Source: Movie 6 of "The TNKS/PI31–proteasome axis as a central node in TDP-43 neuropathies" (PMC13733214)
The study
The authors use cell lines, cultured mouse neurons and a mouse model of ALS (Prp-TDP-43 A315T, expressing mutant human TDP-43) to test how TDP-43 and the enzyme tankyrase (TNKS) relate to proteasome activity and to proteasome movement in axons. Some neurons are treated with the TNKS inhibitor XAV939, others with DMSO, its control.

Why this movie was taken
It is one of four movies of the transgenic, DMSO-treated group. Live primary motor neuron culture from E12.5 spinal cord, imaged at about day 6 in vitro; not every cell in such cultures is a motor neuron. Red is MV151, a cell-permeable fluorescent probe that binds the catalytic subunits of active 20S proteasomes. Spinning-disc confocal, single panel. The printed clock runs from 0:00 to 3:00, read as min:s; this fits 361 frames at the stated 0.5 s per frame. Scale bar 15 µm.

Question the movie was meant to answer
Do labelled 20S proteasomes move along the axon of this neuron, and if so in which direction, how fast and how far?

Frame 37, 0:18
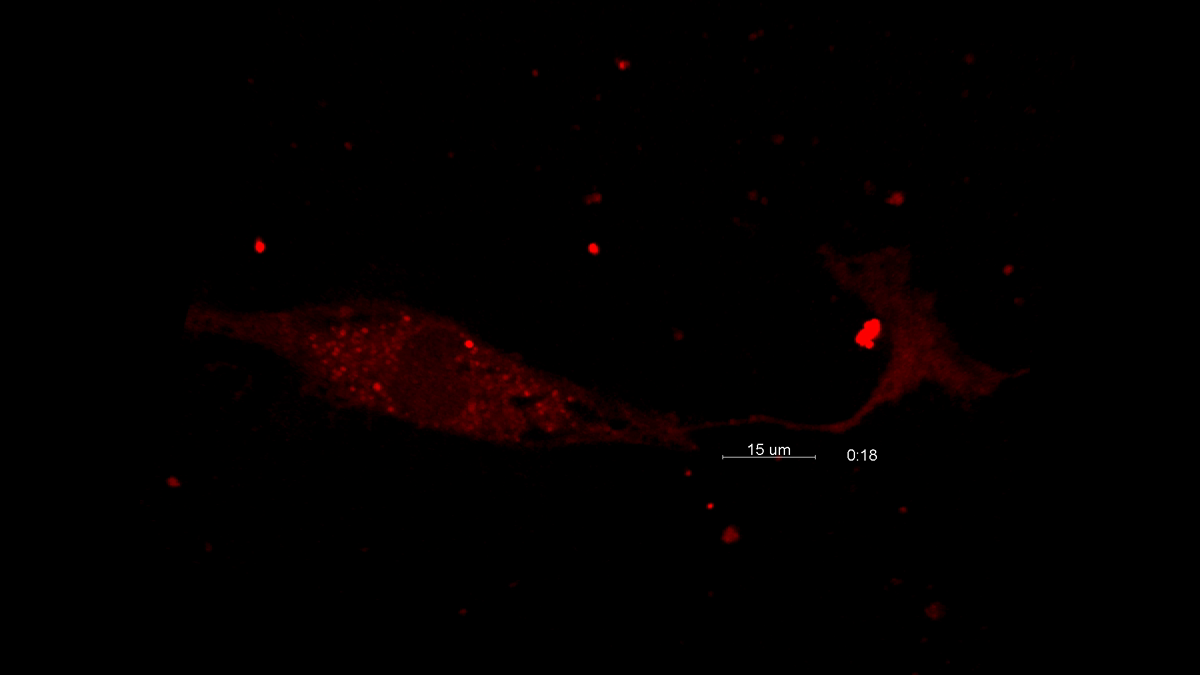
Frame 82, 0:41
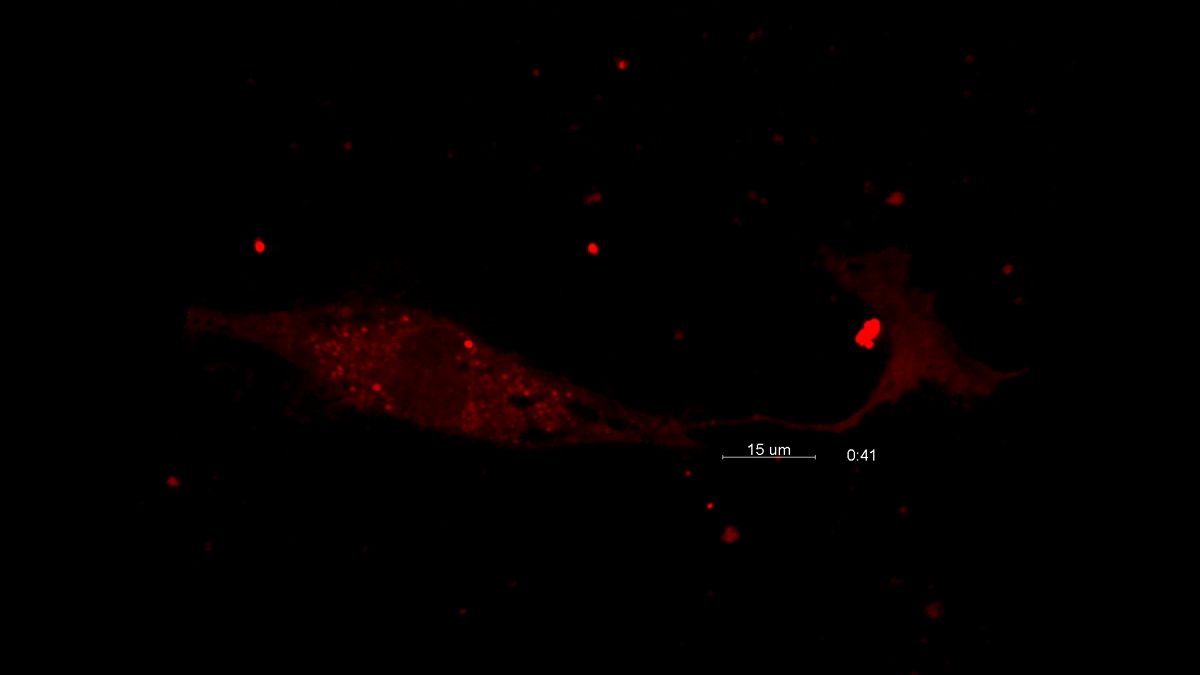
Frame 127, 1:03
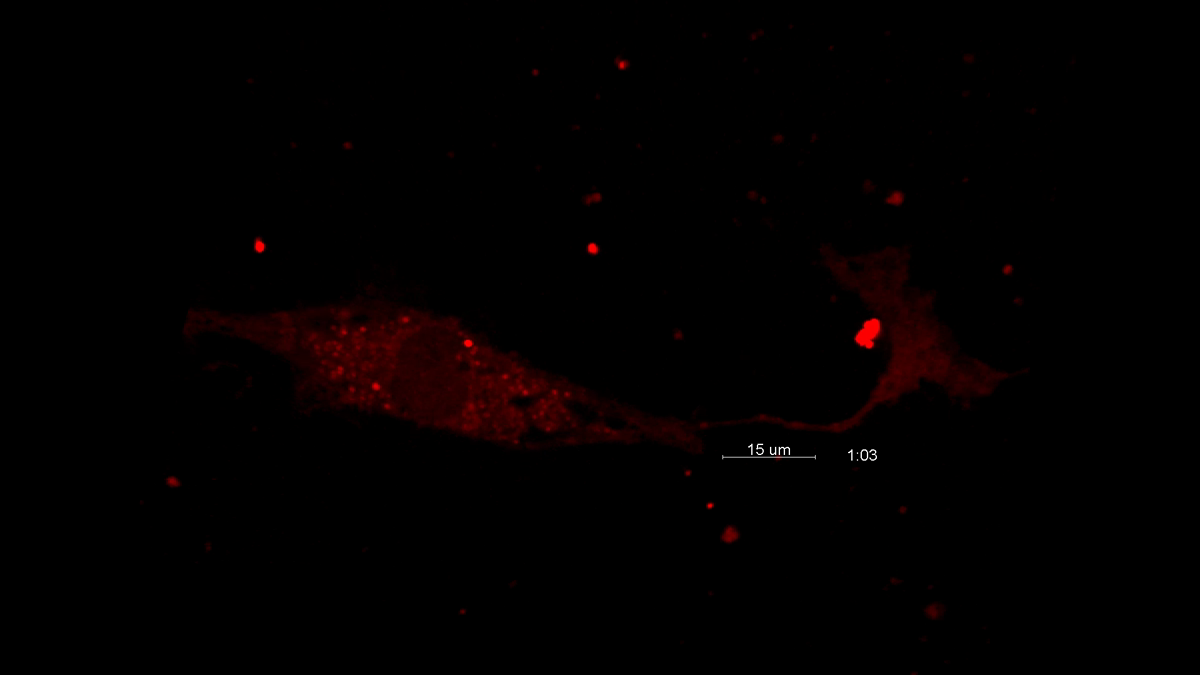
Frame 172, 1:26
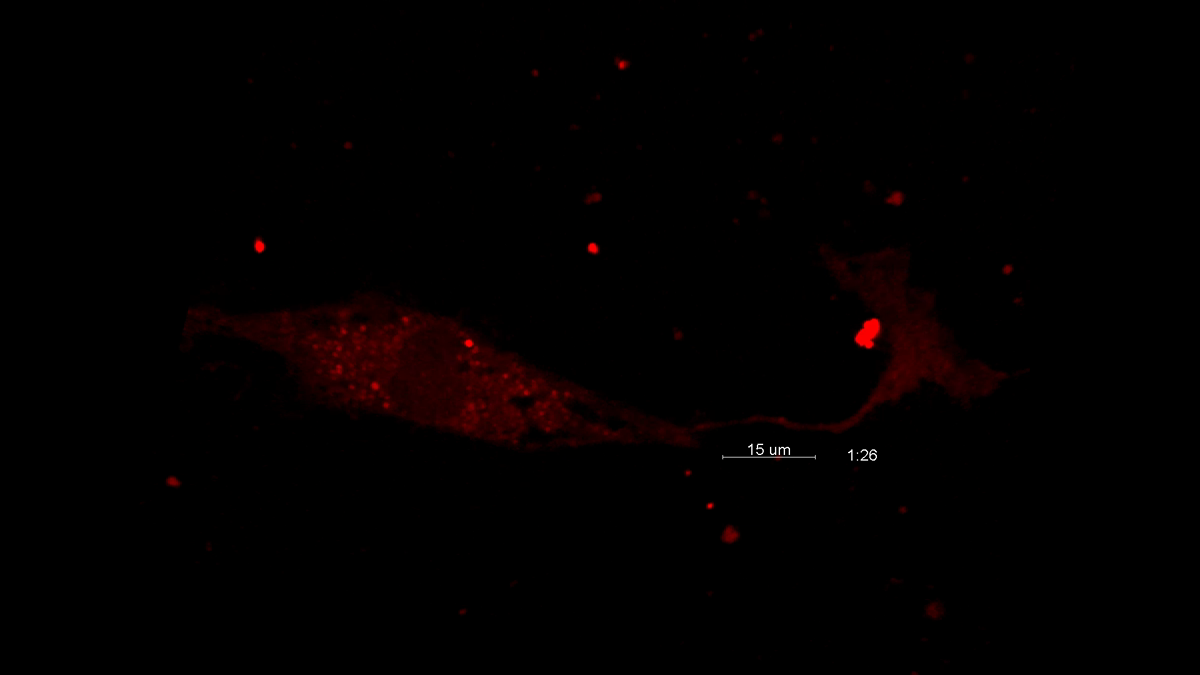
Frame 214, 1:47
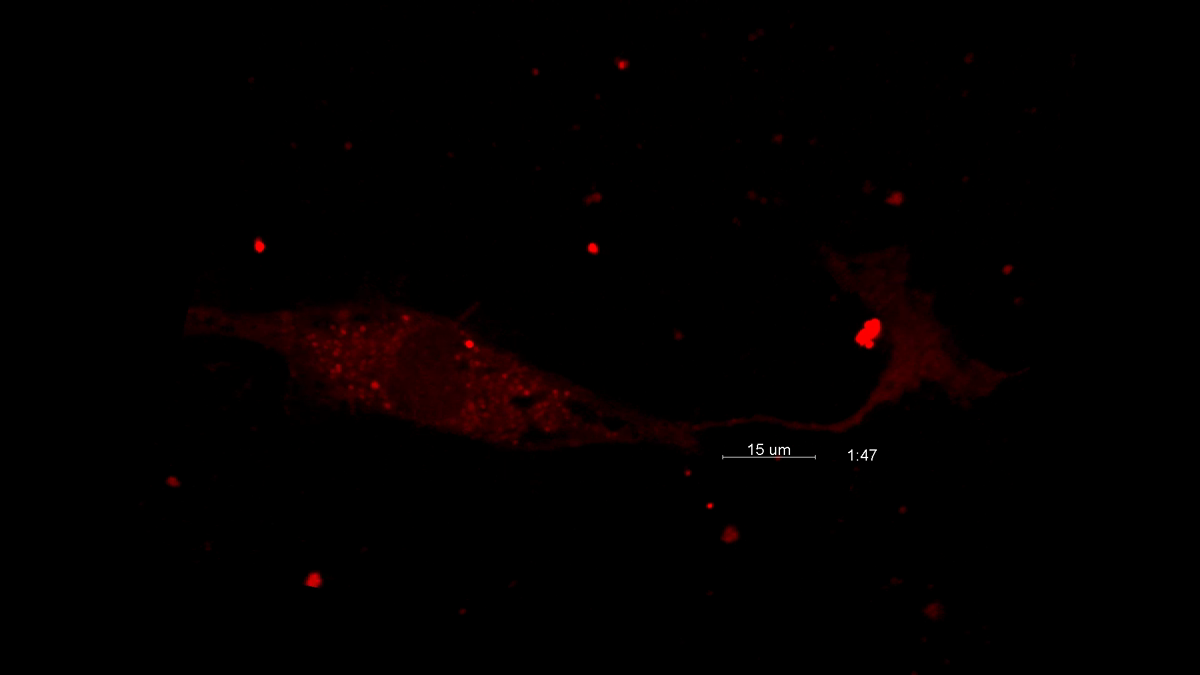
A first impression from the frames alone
Bright MV151 bodies travel mostly toward the soma, and none is seen leaving it. Seen (tracked in the notes; the contact sheets barely resolve it): runs faster than 0.1 µm/s sum to roughly 70 µm inward and 9 µm outward. Bodies emerge from the distal axon, two reach the soma, and none sets out from it. Knowledge: axonal autophagosomes and late endosomes return by dynein, MV151 covalently inhibits proteasomes, and proteasome inhibition can drive dynein-dependent collection of aggregates. Inference: the visible cargo may be proteasomes being cleared, or probe in endolysosomes or inhibitor-induced aggregates, rather than working proteasomes being supplied. A motility count would then measure clearance traffic, which changes how a TDP-43 or tankyrase effect is read.

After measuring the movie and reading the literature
Most moving proteasome-probe spots head toward the cell body
In one neuron from ALS-model mice, all 11 tracked path segments of bright proteasome-dye spots ended nearer the cell body than they began, matching a shift the authors report in pooled data, but the movie cannot show whether the spots are working proteasomes or material being cleared.

First, what could not be tested. The clearance reading needs a marker for organelles, a tagged 20S subunit and an inhibitor pre-block; none exists here. No outward test track was injected, so "none leaves the soma" has no measured detection limit. The paper's main figures for this experiment could not be opened.

The direction itself is real in this one process. A kymograph from the soma's taper to the distal expansion shows mostly inward tracks. Of 11 hand-seeded segments, 11 end nearer the soma; some may be pieces of the same body. Runs faster than 0.1 µm/s total 72 µm inward and 10 µm outward, close to the first reader's figures. A seed-free correlation agrees, 0.31 inward to 0.12 outward at 0.3 µm/s, with a much smaller gap at 0.05 µm/s. Against the simple picture, 6 of 11 segments contain some outward running, and the bright body B creeps out about 5 µm before turning near frame 171. Two segments pass into the taper and none starts there. Fixed debris shifts by at most about 0.2 µm, so drift is excluded.

Elsewhere the bias is not universal. It appears in 2 of 5 other movies, both transgenic (5 and 8). Movie 7 is mostly still and crossed by debris. Wild-type Movie 1 is balanced and wild-type Movie 2 runs net outward, though its parent soma is uncertain. With this movie that is 3 of 4 transgenic and 0 of 2 wild-type neurites: consistent with the paper's 59% against 47% retrograde, too few to confirm it. The authors themselves call their reading tentative because absolute flux and delivery to the soma were not directly measured.

Cargo identity stays open. A methods paper that includes this same probe reports perinuclear staining surviving a proteasome block and a cathepsin off-target; it also says non-specific labelling was generally not detected and that the residue was weaker and strongest with another probe. Here the diffuse nuclear and cytoplasmic label looks like true proteasome signal, while bright excess holds only about a fifth of the axonal signal, a threshold-dependent figure. Dynein moving 20S through PI31, the authors' model, predicts inward runs equally well, so direction alone cannot choose.

The cell is unusually large, and about 40% of cells in these cultures are not CHAT-positive, so motor-neuron identity and axon polarity are assumed. What remains is a well-measured single example of a reported shift.

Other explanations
Cargo rivals (about 15% left for other cargo); none was tested, and each is compatible with motor traffic.
1. Endolysosomal or autophagic organelles with off-target probe or engulfed proteasomes (~40%). For: cytoplasmic puncta crowd near the nucleus; a methods paper that includes this very probe (ABP3) saw perinuclear staining surviving epoxomicin and notes a cathepsin off-target for vinyl sulphones; autophagic vacuoles return along axons (abstract). Against: the same paper says no a-specific labelling was generally detected, the residual staining was weaker and strongest with another probe, and the off-target occurs only in specific tissues; diffuse nuclear and cytoplasmic signal (nucleus 42, cytoplasm 48-60) looks like real proteasome labelling; WT bodies go both ways.
2. Active 20S proteasomes on dynein through PI31, the authors' model (~35%). For: predicts inward runs; diffuse pattern as above. Against: no co-label on moving bodies; bright excess is a minority of the axonal signal.
3. Inhibitor-induced aggregates (~10%). For: covalent inhibitor, 1 µM for 1 h; active proteasomes can be recruited to polyQ aggregates. Against: two equally labelled WT neurites are balanced or outward, weak because genotype differs.
Observation rivals: drift or codec artefact (<3%; debris steady). Chance or atypical cell making this neuron extreme (~25%).

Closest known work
Nearest, opened: PMC13733214 (source). Same: retrograde share raised in Tg neurons, pooled. Left over here: run-length totals for one neuron (72 vs 10 µm), a detail rather than a new finding.
PMC6710370 (opened): includes MV151 itself (BodipyTMR-Ahx3L3VS) in U2OS cells; diffuse nuclear and cytoplasmic pattern, weaker non-specific perinuclear staining, cathepsin off-target in specific tissues; no axonal transport in the passages read.
PMC6438883 (opened in part): probe review including MV151; no axonal traffic in passages read.
PMC5235353 (not opened, abstract): retrograde axonal autophagic vacuoles; no proteasome probe.
PMC6884526 (not opened, abstract): amphisomes moved to the soma by dynein.
PMC8732087 (not opened, abstract): proteasome autophagy; not neuronal transport.
Primary papers on PI31 as transport adaptor and on fast axonal transport of proteasomes are recalled from memory; title searches did not return them.

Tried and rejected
Drift and codec artefacts: debris and frame differences; rejected for frames after 13. Seed-choice bias: seed-free correlation gives the same sign. Organelle identity from body brightness over time: noisy, confounded by crossings and soma background; not used. Movie 7 inward score: discounted because debris crosses late. Dark nucleus as evidence against proteasome labelling: rejected, nucleus only modestly below cytoplasm. Generalising the inward bias to all MV151 movies: rejected by WT Movies 1 and 2. Not run: synthetic outward tracks, drift checks on other movies, XAV939 movies.

